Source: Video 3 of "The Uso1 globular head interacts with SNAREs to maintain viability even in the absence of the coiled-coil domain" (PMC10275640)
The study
The authors use genetics, live imaging and biochemistry to ask what Uso1 (p115 in animals), a protein acting in traffic between the endoplasmic reticulum and the Golgi, does in A. nidulans, and how its work relates to the small GTPase RAB1 and to the SNARE fusion proteins.

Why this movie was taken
It is part of the basic description of where Uso1 is in living cells. The uso1 gene is tagged with GFP at its own locus, so green reports Uso1; no mutation or treatment is mentioned for this movie. Golgi cisternae in fungi are generally not stacked, so they can be resolved individually by wide-field fluorescence microscopy. A single panel shows a hypha, filmed in one middle focal plane (x, y, t) at 2 frames per second. The printed clock runs from 0 to about 99.5, evidently seconds (the caption gives 200 frames). Scale bar 5 µm.

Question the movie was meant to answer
How is Uso1-GFP distributed in the hypha, and how does its signal behave over time?

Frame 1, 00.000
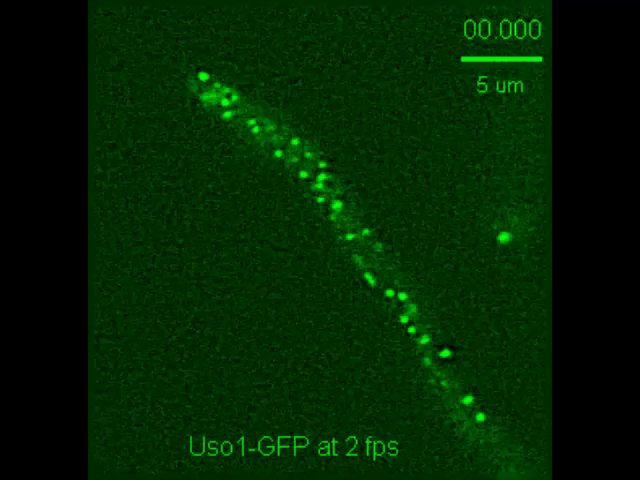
Uso1 is a long coiled-coil tether, known from yeast and animal work to catch COPII vesicles leaving the ER and hold them at the early Golgi, helped by RAB1, until SNAREs fuse the membranes. A growing hypha relies on this step because the wall and membrane cargo delivered to its tip must first pass from ER to Golgi. Uso1 is a peripheral protein that can bind membranes and leave them, so endogenous Uso1-GFP should report where and for how long the tether is recruited.

At the start, Uso1 is concentrated on some thirty to forty separate puncta spread along roughly 30 µm of hypha, over a faint haze that probably combines cytosolic Uso1 with out-of-focus structures. This scatter fits a fungal Golgi of unstacked, dispersed cisternae, so each spot is probably an early cisterna or the ER-Golgi interface beside it, although one label cannot prove which. The puncta crowd at one end, probably the growing apex, and thin out farther back, as expected if early Golgi is enriched where secretory demand is highest. Their brightness varies, which could reflect different Uso1 loads, different stages of maturation or depth relative to the single focal plane. Only later frames can show whether individual puncta persist, move, or gain and lose Uso1.

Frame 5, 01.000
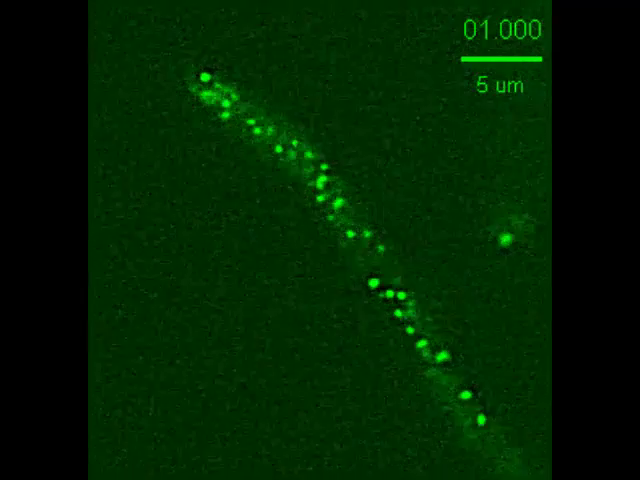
Uso1 stays on the same set of membranes over this first second. Most puncta can be matched one to one, and they keep their approximate neighbours and brightness. The tether is therefore held on lasting structures, probably early Golgi cisternae, although individual Uso1 molecules could still be exchanging with the cytosol without changing a spot's total.

The cisternae jostle rather than travel. Most shift by a few tenths of a micrometre at most, some toward the presumed apex and others away from it. In the rear half, one punctum moves roughly half a micrometre apexward, while an elongated one becomes round and shifts slightly backward within half a second. This looks more like loosely confined motion in streaming or crowded cytoplasm than sustained motor-driven transport, though one second is too short to exclude it.

A few weaker puncta fade. In budding yeast a Golgi cisterna takes on the order of a minute or more to mature, but that says how long a cisterna may keep a protein, not how quickly a peripheral tether lets go. Drift out of the single focal plane and Uso1 release therefore both remain possible.

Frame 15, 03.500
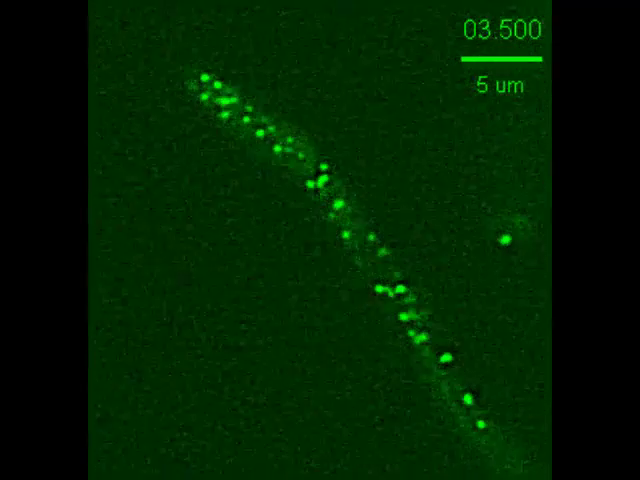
Early Golgi cisternae keep their Uso1 while shifting against one another, with no common direction. In the rear half, the bright leading member of a row of three drifts about half a micrometre away from the presumed apex over 2.5 seconds, while the third moves slightly apexward, so the row tightens; just behind it, two others also draw together. Opposite moves by near neighbours argue against bulk streaming or stage drift. At roughly 0.2 µm/s they are also far slower than the motor-driven early endosomes described in this fungus, which run at micrometres per second. Loose tethering in crowded cytoplasm remains the best guess.

The middle punctum of that row dims as the third brightens. Near the apex, a blurred patch resolves into distinct puncta, one elongated, probably two cisternae too close to separate. Such opposite changes within seconds are probably focal shifts, though local Uso1 binding or release is not excluded. Closeness alone does not show fusion.

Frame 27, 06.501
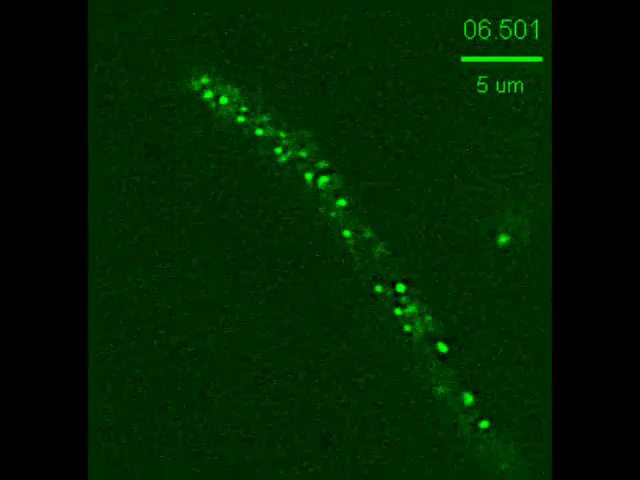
Most Uso1-bearing cisternae stay loosely anchored, but one breaks the pattern with a short dash. In the rear half, an isolated bright punctum stays put until about 4 seconds, stretches along the hyphal axis to about 1 µm, and by 5 seconds has moved about 1.3 µm apexward. It then rounds up and backtracks more than half that distance by 6 seconds. Brief bouts can therefore exceed 1 µm/s, far above the slow jostling of the other cisternae. A passing pull from a motor is possible, but so is a local cytoplasmic surge. The punctum behind stretches at 4 seconds, shifts about half a micrometre forward and is back by 6.5, and the nearest bright one ahead blurs out of view at 5 seconds, while the next beyond it barely moves. The stretch could be a pulled membrane, or blur during the exposure.

Farther ahead, the third member of the row of three broadens sideways, then becomes one round spot, and near the apex the elongated patch also reduces to one. Overlap and focal drift explain both; neither demonstrates fusion or Uso1 release.

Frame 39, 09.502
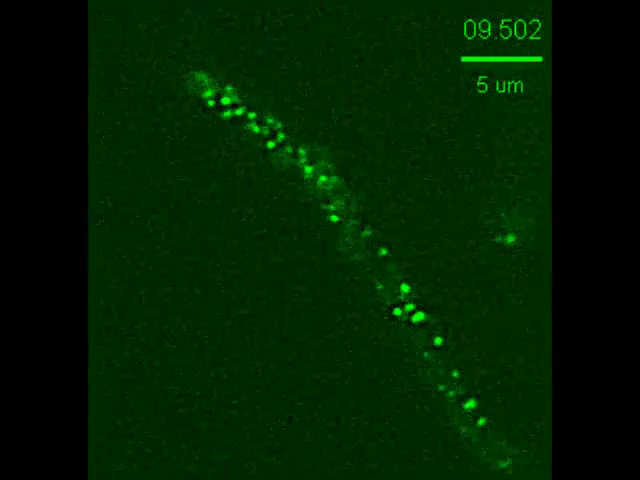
Uso1 stays on a lasting set of cisternae whose excursions tend to be confined. In the rear half, the foremost bright punctum of a cluster stretches along the hyphal axis, shifts about 0.7 µm away from the presumed apex by 7.5 seconds, then creeps most of the way back over the next two. Its nearest neighbours barely follow. Such a return fits a cisterna held by a flexible attachment, perhaps to ER exit sites, but random motion in crowded cytoplasm could do the same.

Beside it, one punctum fades almost in place over one to two seconds. Meanwhile a diffuse patch farther forward sharpens into a lasting punctum, and more cisternae resolve near the apex while its outermost region blurs. Changes in both directions point mainly to depth movements through the single focal plane; the fading spot alone could be Uso1 release. Mid-hypha, two puncta blur together and one remains bright, but their identities are lost, so fusion cannot be inferred.

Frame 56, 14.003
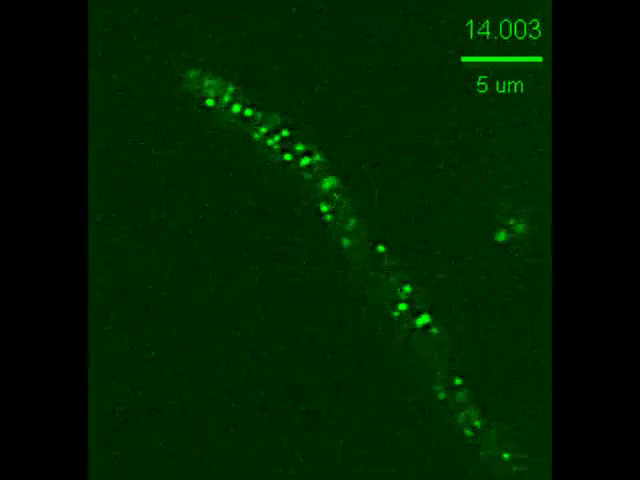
Uso1 stays on much the same cisternae, which keep wandering on short leashes. The isolated punctum ahead of the rear cluster drifts about 0.7 µm apexward by 11 seconds, blurring on the way, then returns within half a second and settles close to its starting point. It blurs and regains brightness while remaining trackable, good evidence that dimming can be focal rather than Uso1 release. A second confined out-and-back strengthens the flexible-attachment idea, although crowding could still account for it.

Close neighbours also part. The tight trio in the rear cluster separates around 12 seconds as its largest member slips backward, so contact there did not mean lasting fusion.

Farther back, a bright punctum held until about 11.5 seconds and then became a diffuse patch, while another sharpened behind it and stayed. Spreading favours movement in depth, and opposite changes nearby argue against whole-cell focus drift, but loss of Uso1 from that cisterna remains possible.

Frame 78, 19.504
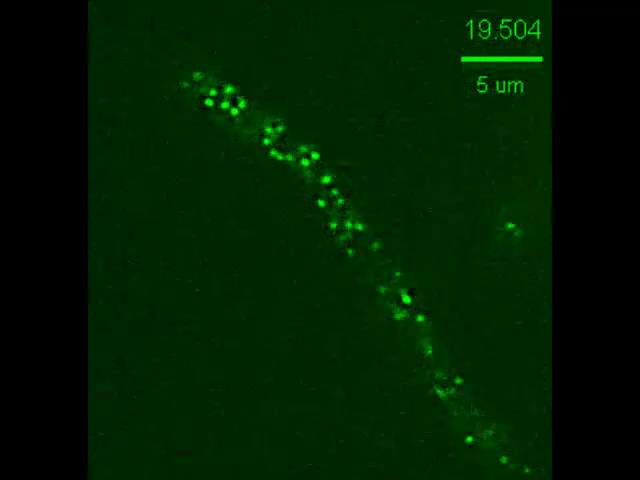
Uso1 stays on many separate cisternae, but one body makes the longest directed run so far. It shows clearly just ahead of the rear cluster at 15.5 seconds, stretched along the hyphal axis, and by 18 seconds has moved about 3.3 µm apexward, averaging roughly 1.3 µm/s and dimming on the way. Cisternae in the rear cluster and ahead of it do not travel along, which favours a motor pull over bulk flow, though no motor is visible here. It passes the isolated punctum, lost at 16 seconds and seen again near its old place by 17, so the two could have changed roles there.

Mid-hypha, a zone that was mostly haze sharpens stepwise from about 16.5 seconds into several discrete puncta, and blurred patches near the presumed apex also become distinct. Much of the earlier haze was therefore probably cisternae outside the single focal plane rather than cytosolic Uso1. The subapical cisternae gather tipward while the next group shifts slightly back, widening the gap between them to about 2 µm.

In the rear cluster, a small punctum brightens until 16.5 seconds, then dims almost in place within about a second; the bright member of the separate side group also fades late. Movement in depth and Uso1 release both fit.

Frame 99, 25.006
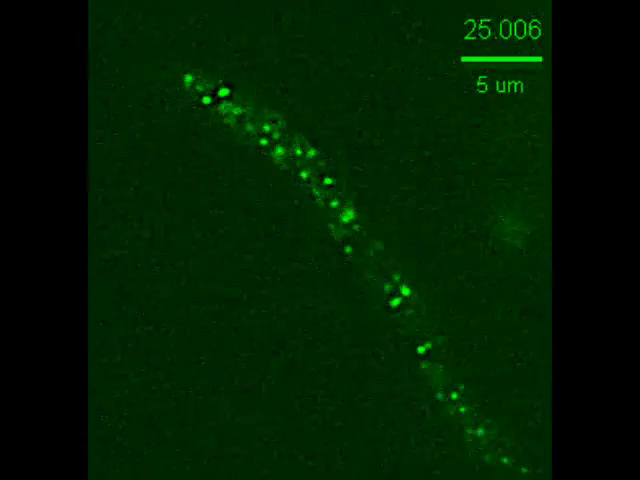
Uso1 remains on discrete cisternae throughout these five seconds, but their arrangement keeps changing. The gap that had opened behind the subapical group fills again with weak puncta and haze, so that separation was a passing rearrangement. In the rear cluster, the largest punctum barely moves while the diffuse patch beside it condenses by 22.5 seconds into a bright spot that persists, probably a cisterna entering the focal plane, although new Uso1 recruitment is possible.

Cisternae also meet repeatedly. Behind that cluster, two puncta nearly 1 µm apart appear as one blurred spot around 22.5 seconds, and two are seen again by 24, arguing for overlap rather than fusion, if they are the same pair. The oval formed near the presumed apex and the larger mid-hypha spot at the end therefore need not be fused cisternae.

In the separate side group, a sharp punctum spreads by 21.5 seconds into a broad halo that stays diffuse; this fits defocus. Uso1 release could also leave haze, but should not first enlarge the spot.

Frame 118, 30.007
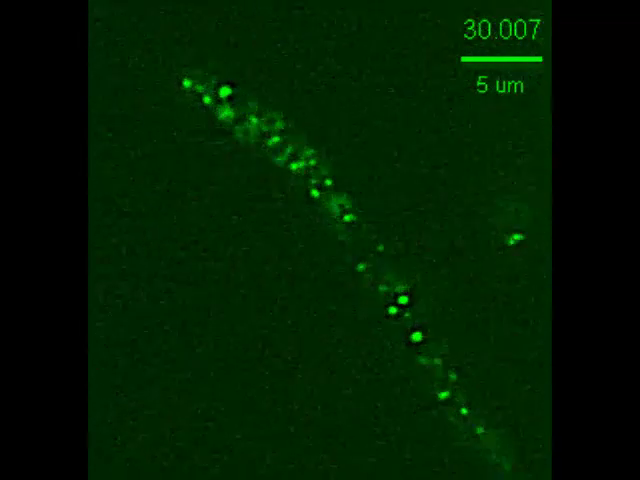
Uso1 remains on cisternae that mostly wander locally, but two bodies move fast in opposite directions at the same moment. The isolated mid-hypha punctum shifts about 1.4 µm away from the presumed apex between 25 and 25.5 seconds, if it is the same one, and another half micrometre by 26.5. It blurs and resharpens there, so it probably kept its Uso1. Meanwhile part of the large spot just ahead stretches apexward and moves about 1 µm within a second, leaving one compact cisterna behind, so that spot was two bodies. Opposite runs less than 4 µm apart fit separate motor pulls better than one cytoplasmic surge, though local counterflow is possible.

Farther back, the two bright cisternae of the rear cluster slip a little under half a micrometre rearward. Two puncta behind them, about 1 µm apart at 27 seconds, converge, touch by 28.5 and from 29 appear as one larger, brighter spot that shifts apexward. It keeps most of the pair's combined signal, so neither simply left focus; fusion and overlap both fit.

The separate side group sharpens by 26.5 seconds, blurs again, then resolves into two lobes by 30. This reversal strengthens defocus over Uso1 release as the reason for its earlier haze.

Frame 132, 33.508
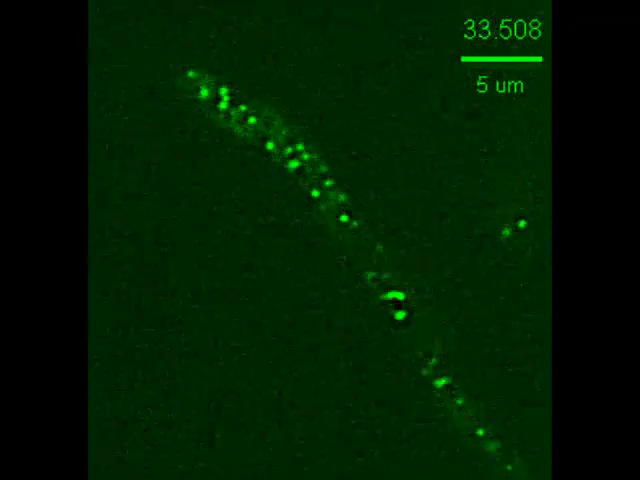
Uso1 stays on membranes even as one bright cisterna changes neighbourhood. The large punctum behind the rear pair, formed when two seemed to merge, holds until 31 seconds, then spreads into a diffuse patch that moves apexward and resharpens beside the pair by 33. If it is the same body, it covered about 1.4 µm in two seconds, leaving its focal plane and returning with its Uso1. It stays one unit, so fusion remains possible, though neither settled nor required.

The smaller member of the pair meanwhile elongates and joins its larger neighbour in a curved band about 1.5 µm long. The arriving cisterna may have pushed or dragged it, but a transient membrane contact or plain overlap would look the same.

In the separate side group, the two lobes part by about 1 µm, confirming two cisternae. Near the presumed apex, a large bright spot gives way to several smaller puncta as nearby haze resolves, which fits unmixing in depth better than new Uso1 recruitment.

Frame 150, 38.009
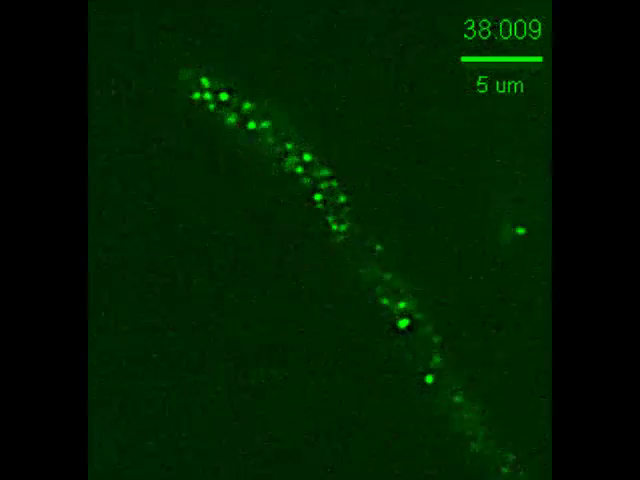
Uso1-bearing cisternae that touch can part again: the curved band of the rear cluster shows two lobes by 34 seconds and two puncta about 0.8 µm apart by 35, still distinct at 38. This argues against stable fusion and favours transient contact or overlap. The large cisterna beside them stays bright and single, shifting about half a micrometre rearward, while the next one back rounds up and drifts obliquely toward the apex.

Mid-hypha, a bright punctum becomes a hollow patch around 35 seconds, then a diffuse spot with a compact one at its edge. Defocus can produce a ring, but a fenestrated early cisterna could look similar; this view cannot decide.

Farther back, the isolated bright punctum gains a close neighbour by 37 seconds and dims as the two become nearly equal. A faint patch preceded the neighbour there, so entry into focus is likelier than fission. The rearmost puncta fade to haze as one side-group cisterna resharpens, showing no hypha-wide release of Uso1.

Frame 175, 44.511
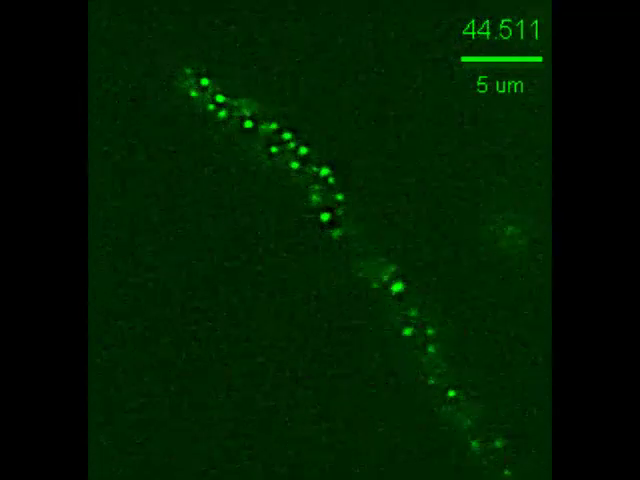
Uso1 stays on its cisternae through a clear round trip in and out of focus. In the rear cluster, the punctum nearest the large cisterna opens by 40 seconds into a hollow patch about 1 µm wide, stays broad and often hollow while drifting apexward, and at 44 snaps back into a compact bright spot about 1 µm from its start. Its total signal stays roughly level throughout, so the tether spread out of focus rather than left. This makes defocus the likelier explanation for the earlier hollow patch too, rather than a fenestrated cisterna. The large cisterna beside it moves rearward meanwhile, so the two end nearly 3 µm apart.

Mid-hypha, two weak adjacent puncta give way within a second to one bright punctum that lasts the remaining 5.5 seconds. Fusion or added Uso1 could produce this, but so could a cisterna rising into focus.

Farther back, the isolated punctum behaves differently: from 40 to 42 seconds it dims almost in place, stays compact, and loses its signal without opening into a patch. Uso1 release is a serious candidate here, though a steep move in depth is not excluded. The side group blurs, resharpens and blurs again, too reversibly for Golgi maturation.

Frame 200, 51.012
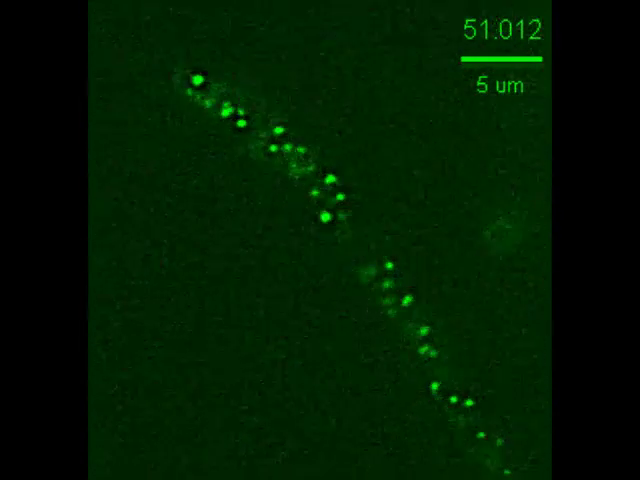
Uso1 stays on a lasting set of cisternae after 51 seconds, and some are strikingly immobile. At the back of the crowded front group, the largest punctum stays within about 0.3 µm of its mean position throughout, while the bright one across the gap behind it creeps about 1 µm rearward. Anchorage therefore seems to be set cisterna by cisterna, perhaps by individual links to the ER.

A smaller cisterna sharpens behind the anchored one by 45.5 seconds, lies against it at 49, and by 50 only one clear spot remains. This is a candidate fusion, but faint haze persists near the smaller one's earlier position and the large spot does not stay brighter, so departure in depth is at least as likely.

Beside them, a diffuse patch condenses within a second into a punctum that persists, while farther forward several puncta blur into haze. Behind the gap, one bright punctum fades within about a second as more resolve farther back. These mixed changes again favour movement in depth over coordinated Uso1 release.

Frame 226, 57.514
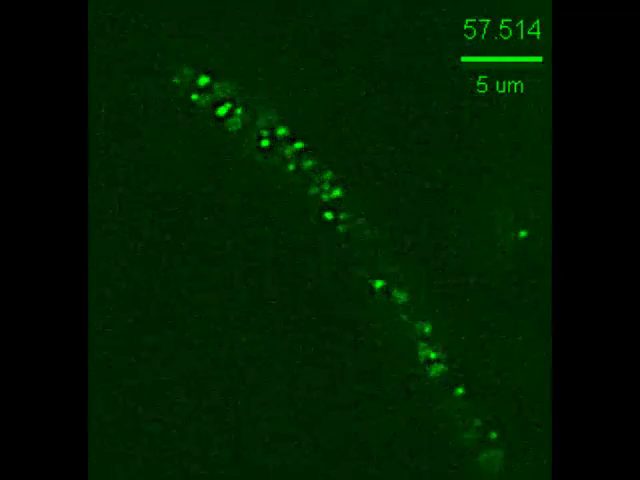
Uso1 remains on most cisternae, but the one that had been creeping rearward behind the gap disappears. It is bright at 51 seconds, weak but still compact at 51.5 and almost gone by 52.5, close to where it stood; Uso1 release and a quick move out of focus both fit. Just ahead of that place, two weaker bodies about 0.7 µm apart are joined in a C-shape at 53.5 seconds, and from about 55 a single punctum brightens there. This could be fusion, transient contact or passing overlap.

Toward the rear of the hypha, two puncta just under 1 µm apart converge by 53 seconds and appear as one from 54 to 57.5. The survivor carries only about half of the pair's earlier signal, so one of them probably left focus or lost Uso1 rather than fused. The cisterna ahead of them advances about 1 µm apexward, compact and bright at 55 seconds, then blurs into the next cluster.

The anchored cisterna ahead of the gap still hardly moves. Near the apex, a steady bright punctum spreads into a broad patch within the last second, as the separate side group, probably in a neighbouring hypha, condenses from haze into a sharp spot. Both changes fit movement in depth, since the size of the spot changes too.

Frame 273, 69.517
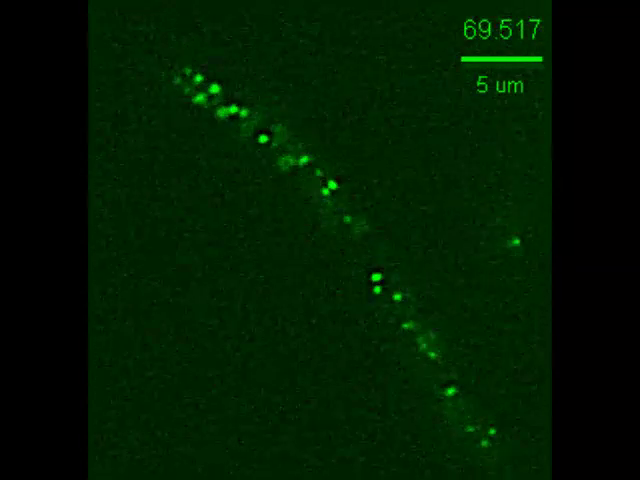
Uso1 stays on cisternae that pair and separate within seconds. Just behind the gap, the punctum seen since about 55 seconds creeps only about half a micrometre apexward. A faint companion on its apexward side touches it at 65 seconds; by 66 the smaller lobe lies on the rearward side, so the companion either slid past or was replaced. The two stay joined as a curved body until 68.5 and by 69.5 are compact spots about 0.8 µm apart. That contact therefore did not produce lasting fusion.

In the front group, a bright pair lying close together from about 61 seconds stays two until 66.5 and appears as one round spot from 67.5 on. That spot keeps nearly all of the pair's combined signal, so neither member simply left focus: this is one of the better fusion candidates, though tight overlap looks the same.

The anchored cisterna ahead of the gap weakens by about 61 seconds and can no longer be followed securely, so anchorage, or its Uso1, seems temporary. Near the closing pair, a diffuse patch condenses into a bright punctum by 63.5 seconds, then spreads again almost in place by 69.5, and the side group blurs and returns several times. Such reversals favour defocus over cycles of Uso1 binding.

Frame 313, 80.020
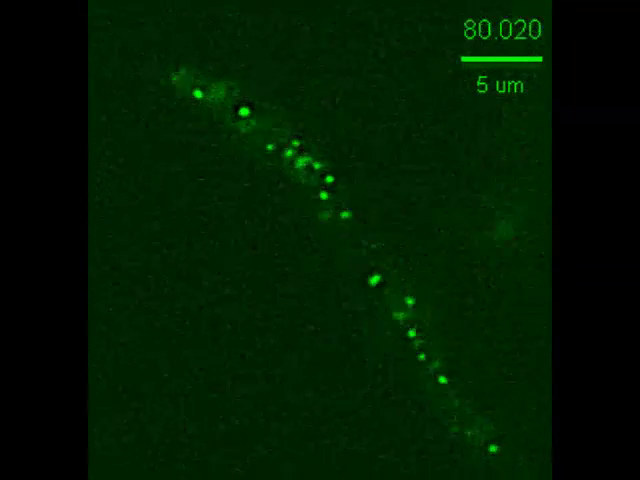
Uso1 can stay on one cisterna for tens of seconds: the bright punctum just behind the gap still barely moves and can be followed back to about 55 seconds, so it has kept Uso1 for roughly 25 seconds. That sets a lower limit for the tether's residence there, though single molecules may exchange. Its smaller companion stays distinct until 79 seconds, by then dimmer and about 1 µm away, and is gone at 79.5. Since it was moving off rather than in, departure from focus or loss of Uso1 explains this better than fusion, although the remaining spot looks oblong.

The touching pair ahead of the gap also remains two and parts to about 1 µm, so prolonged contact need not lead to fusion. Nearer the apex, a row of three becomes one bright punctum by 71.5 seconds, which then drifts about half a micrometre rearward. It holds only some 60% of the row's earlier signal, so at least one member probably left focus or lost Uso1, whatever the others did.

Near the tip, haze condenses into sharp puncta by 76.5 seconds, and two of these spread again after 78 while one between them stays compact. Such selective spreading favours depth movement over coordinated Uso1 release.

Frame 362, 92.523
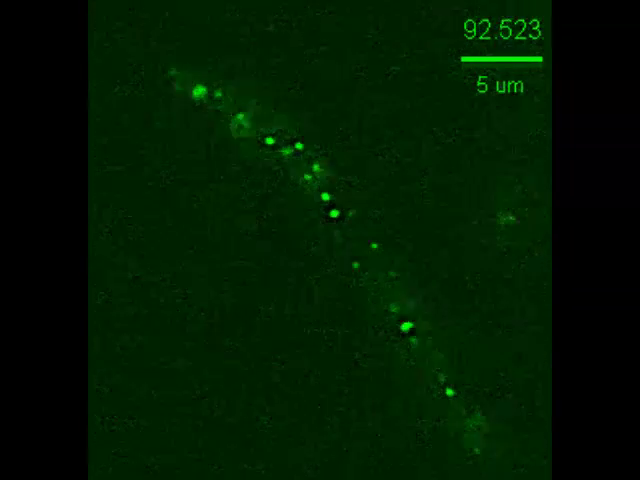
Uso1 finally leaves view at the long-followed cisterna behind the gap: it broadens while shifting apexward at 81.5 to 82.5 seconds, is compact again at 83 to 84, then turns into a lingering broad haze at 84.5. Its visible residence is therefore about 30 seconds, from about 55 seconds on. The broadening, return and lasting haze point to movement in depth rather than the end of Uso1 binding. Weak puncta resolve in the gap by 88.5 seconds; their relation to it is unknown.

At the back of the front group, one cisterna holds within about 0.2 µm throughout, so strong anchorage is still found. Just behind it a neighbour condenses from haze at 83 to 84 seconds, moves about 0.4 µm apexward, then about 0.8 µm back while brightening sharply between 87 and 89. Gradual Uso1 recruitment could contribute, but the origin in haze and the wandering fit entry into focus at least as well.

Farther forward, several puncta crowd into one elongated cluster near 88 seconds, then separate again, leaving two bright ones well over 1 µm apart. Nearer the apex, the steady punctum gains a neighbour by 86 seconds, then a hollow patch appears there, again more likely defocus than a fenestrated cisterna.

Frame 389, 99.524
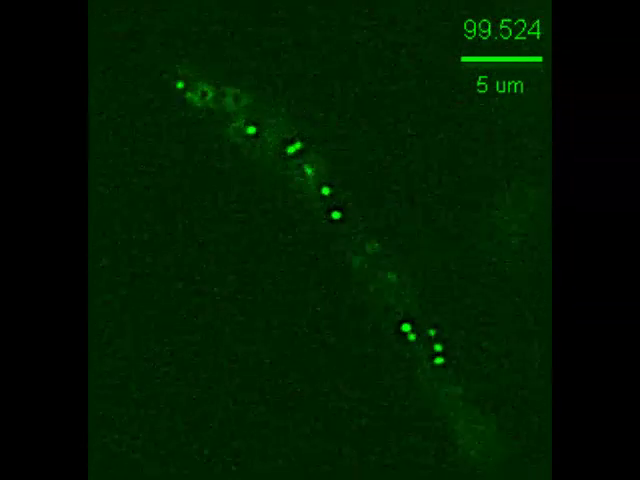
Uso1 remains on separate cisternae to the end of the movie, some held firmly while others roam. The anchored cisterna at the back of the front group and the bright one in the rear cluster each stay within about 0.2 µm of their mean position, whereas one nearer the presumed apex moves about 1.3 µm tipward, fastest in the first second.

Just behind that mover, two cisternae close from about 0.9 µm until they touch by about 96 seconds, yet still show two lobes at 99.5: prolonged contact, not demonstrated fusion. Near the tip, a bright punctum opens into a ring, fills at 98.5 and reopens as a second ring forms beside it, again favouring defocus over fenestrated cisternae.

Beside the rear cluster, three puncta sharpen from 94.5 seconds onward. An isolated one farther back instead fades over about five seconds, staying compact and almost in place, and is gone after 98.5. It never opens into a ring or halo, so this is one of the better candidates for Uso1 release, although a move in depth is not excluded. Uso1 thus marks a persistent, polarised but shifting population, probably early Golgi; one focal plane over 100 seconds cannot settle the timing of Uso1's binding and release.

